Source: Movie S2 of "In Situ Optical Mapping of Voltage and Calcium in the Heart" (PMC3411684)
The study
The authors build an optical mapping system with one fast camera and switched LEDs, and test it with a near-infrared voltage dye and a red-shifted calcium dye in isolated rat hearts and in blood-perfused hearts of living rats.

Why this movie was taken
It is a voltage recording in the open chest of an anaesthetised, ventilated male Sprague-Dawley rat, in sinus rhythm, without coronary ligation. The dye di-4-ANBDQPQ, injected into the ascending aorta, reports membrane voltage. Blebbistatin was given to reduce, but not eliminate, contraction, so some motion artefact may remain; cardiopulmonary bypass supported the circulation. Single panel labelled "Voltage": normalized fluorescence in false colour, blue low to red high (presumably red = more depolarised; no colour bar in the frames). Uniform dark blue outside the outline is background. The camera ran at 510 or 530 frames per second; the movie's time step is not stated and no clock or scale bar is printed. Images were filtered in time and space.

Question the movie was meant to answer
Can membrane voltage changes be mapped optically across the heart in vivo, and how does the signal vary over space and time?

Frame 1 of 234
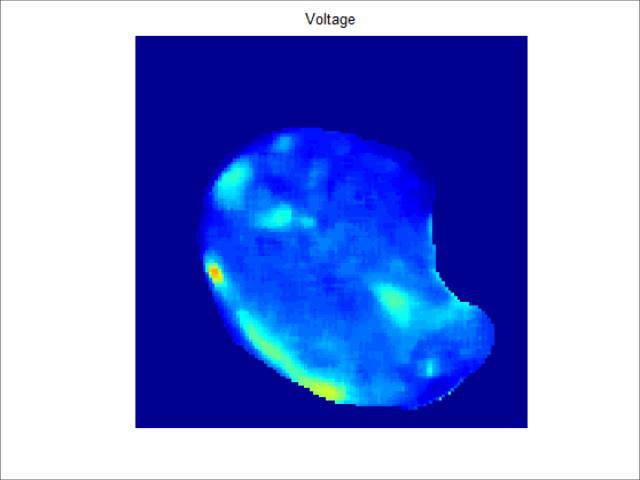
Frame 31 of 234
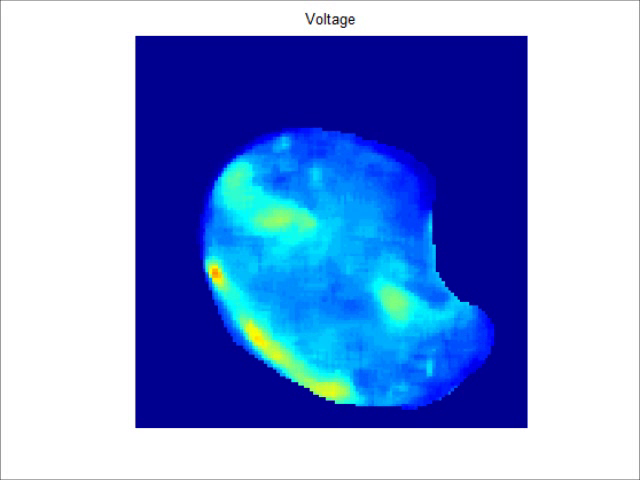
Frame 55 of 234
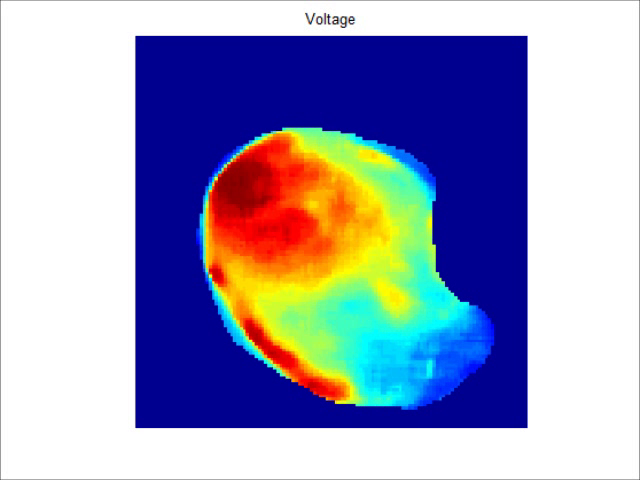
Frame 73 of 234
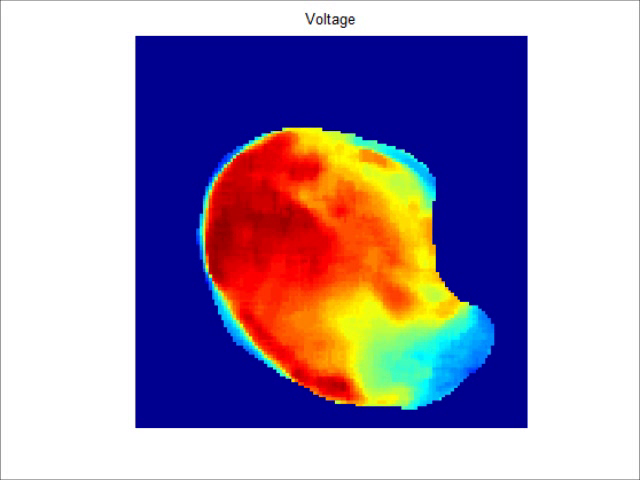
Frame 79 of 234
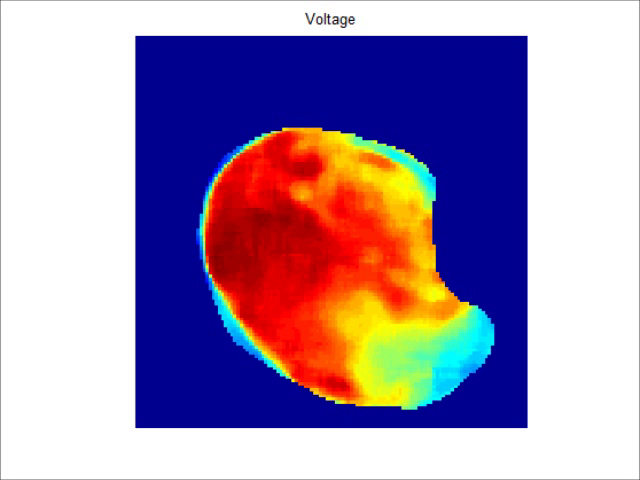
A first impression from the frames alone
The last map looks partly like a negative of the first. In the frames, tissue that reads high before the beat (upper patches, patch near the lobe, strip core, small marginal focus, bright lower margin) is mostly low or intermediate at frame 230. The opposite upper corner and outer lobe, which start among the lowest, end highest. Earlier notes recorded the high-to-low half; the low-to-high half suggests one spatially patterned slow component added to a broadly shared action potential. My inference is that displacement between the start and end of the record, or drift exaggerated by per-pixel scaling, produces much of the apparent recovery map. If so, the apparent late repolarisation of the opposite upper muscle and early repolarisation near the lobe are partly two signs of the same confound. A real repolarisation gradient could coexist with it.

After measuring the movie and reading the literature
Heart motion may partly flip the voltage map
In one recording from one living rat heart, some patches that look bright before the beat end unusually dark and one dark corner ends bright, probably because slow brightness changes such as residual movement are added to the voltage signal before each pixel is rescaled to its own range.

The tests that would settle this (raw fluorescence, tissue tracking, ratiometry, several beats) cannot be run on this file, and the one model comparison available was nearly a tie. The cause below is inferred; the pattern is seen, in one beat of one heart.

The movie holds 39 distinct images, about 75 ms, and stops when the average signal is half recovered. Its final map is therefore not a resting map.

The reported inversion is weak and local. Pre-beat and end levels correlate at about -0.38 (p 0.013-0.023, roughly 44 effective patches). About five of eight named regions change as stated. The outer lobe does not start among the lowest, the marginal focus does not end low, and the strip core ends mid-range. Without the upper-right corner the correlation is -0.12; without the hottest pre-beat pixels too, it is zero.

Some tissue does not behave like voltage alone. At half recovery 280 of 3287 sampled pixels are already below their own pre-beat level; in the isolated, motion-suppressed heart of Movie S1 the count is 0 of 4975. The undershooting pixels have a median pre-beat level at percentile 91. Beside the strip, signal falls and climbs again. The simplest account is residual motion, perhaps with drift, added to a real action potential. If each pixel is scaled to its own extremes (inferred), later undershoot makes rest look high, and later rise makes rest look low. Raw Figure 4A has a bright spot and a dark dot at matching anomalies.

Several results go against this. Variable action-potential duration fits almost as well as a slow term. No single slow component was found. The correlation persists at -0.32 without implausible pixels. Simulated baseline change gave less undershoot and stronger correlation than observed. S1 shows weak negatives itself: voltage -0.18 at its end, calcium -0.27 at half recovery. Correlation sign is therefore not diagnostic; undershoot is the better evidence. In S5, voltage is -0.56 at half recovery but -0.05 at the end, and S3's result depends on how many late images are averaged.

A real gradient may coexist, though paced rat hearts show only about 8 ms dispersion of repolarisation time.

The paper admits residual motion and plots only this recording's upstroke. Motion distorting baseline and recovery while sparing the upstroke is established (PMC10952556). This is a caution against reading recovery from Movie S2, not new biology.

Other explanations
1. Genuine duration/recovery gradient alone: about 12%. For: nearly equal fit; activation time weakly predicts late level, rho 0.13-0.32; one simulation with strong duration variation reached -0.41, others -0.11 to -0.25. Against: those simulations gave almost no undershoot (0-0.2%) and a flat pre-beat map (SD about 0.02 against 0.076 observed). Paced rat hearts had repolarisation-time dispersion of 8.2 ms (PMC3792354), whereas here the upper-right stays near 0.87 to the end while the near-lobe patch is below its pre-beat level.
2. Bleaching, dye washout or slow drift without motion: about 8%. Against: shapes are non-monotonic, opposite signs lie side by side at the strip, and pre-beat drift does not predict late slope (rho 0.07). Not separable from motion without raw data.
3. Chance alignment of a few smooth patches: about 8%. p 0.013-0.023, about 44 effective patches, dependent on one corner.
4. Activation order causing both maps: about 2%. Pre-level versus activation time -0.04 to 0.17; partial pre-late correlation stays -0.32 to -0.41.

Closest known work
Nearest: PMC10952556 (opened in passages), review: motion distorts baseline and repolarisation, largely spares the upstroke, varies by pixel with motion, dye and illumination, and scatters duration maps. Same mechanism. What is left as new is only that this movie's pre-beat and late maps are weakly sign-reversed, an example not a principle; no such map comparison was in the passages read.
PMC6224482 (opened in passages): per-pixel min-max normalisation and synthetic moving hearts with artefacts. Same display operation, different preparation.
PMC7244500 (opened in passages): in situ pig mapping, contraction-distorted signals at edges; 90% repolarisation judged motion-sensitive. Other species and dye.
PMC3792354 (opened in passages): rat repolarisation dispersion 8.2 ms under pacing. Contrasting benchmark.
PMC7264405 and PMC13370694: search result only, not opened.

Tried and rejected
Whole-map negative: rejected (-0.37, vanishing without upper-right and hot patches). Activation order as common cause: rejected. Edge-only effect: rejected, interior -0.54. Single slow spatial component: not demonstrated (SVD; model comparison). Negative correlation alone as proof of motion: rejected, since duration variation reached -0.41 in one simulation and motion-suppressed S1 shows weak negatives. Regression on raw-image gradient: not possible, figure pixels unavailable to scripts. First surrogate rerun returned no output and was repeated on subsampled maps.

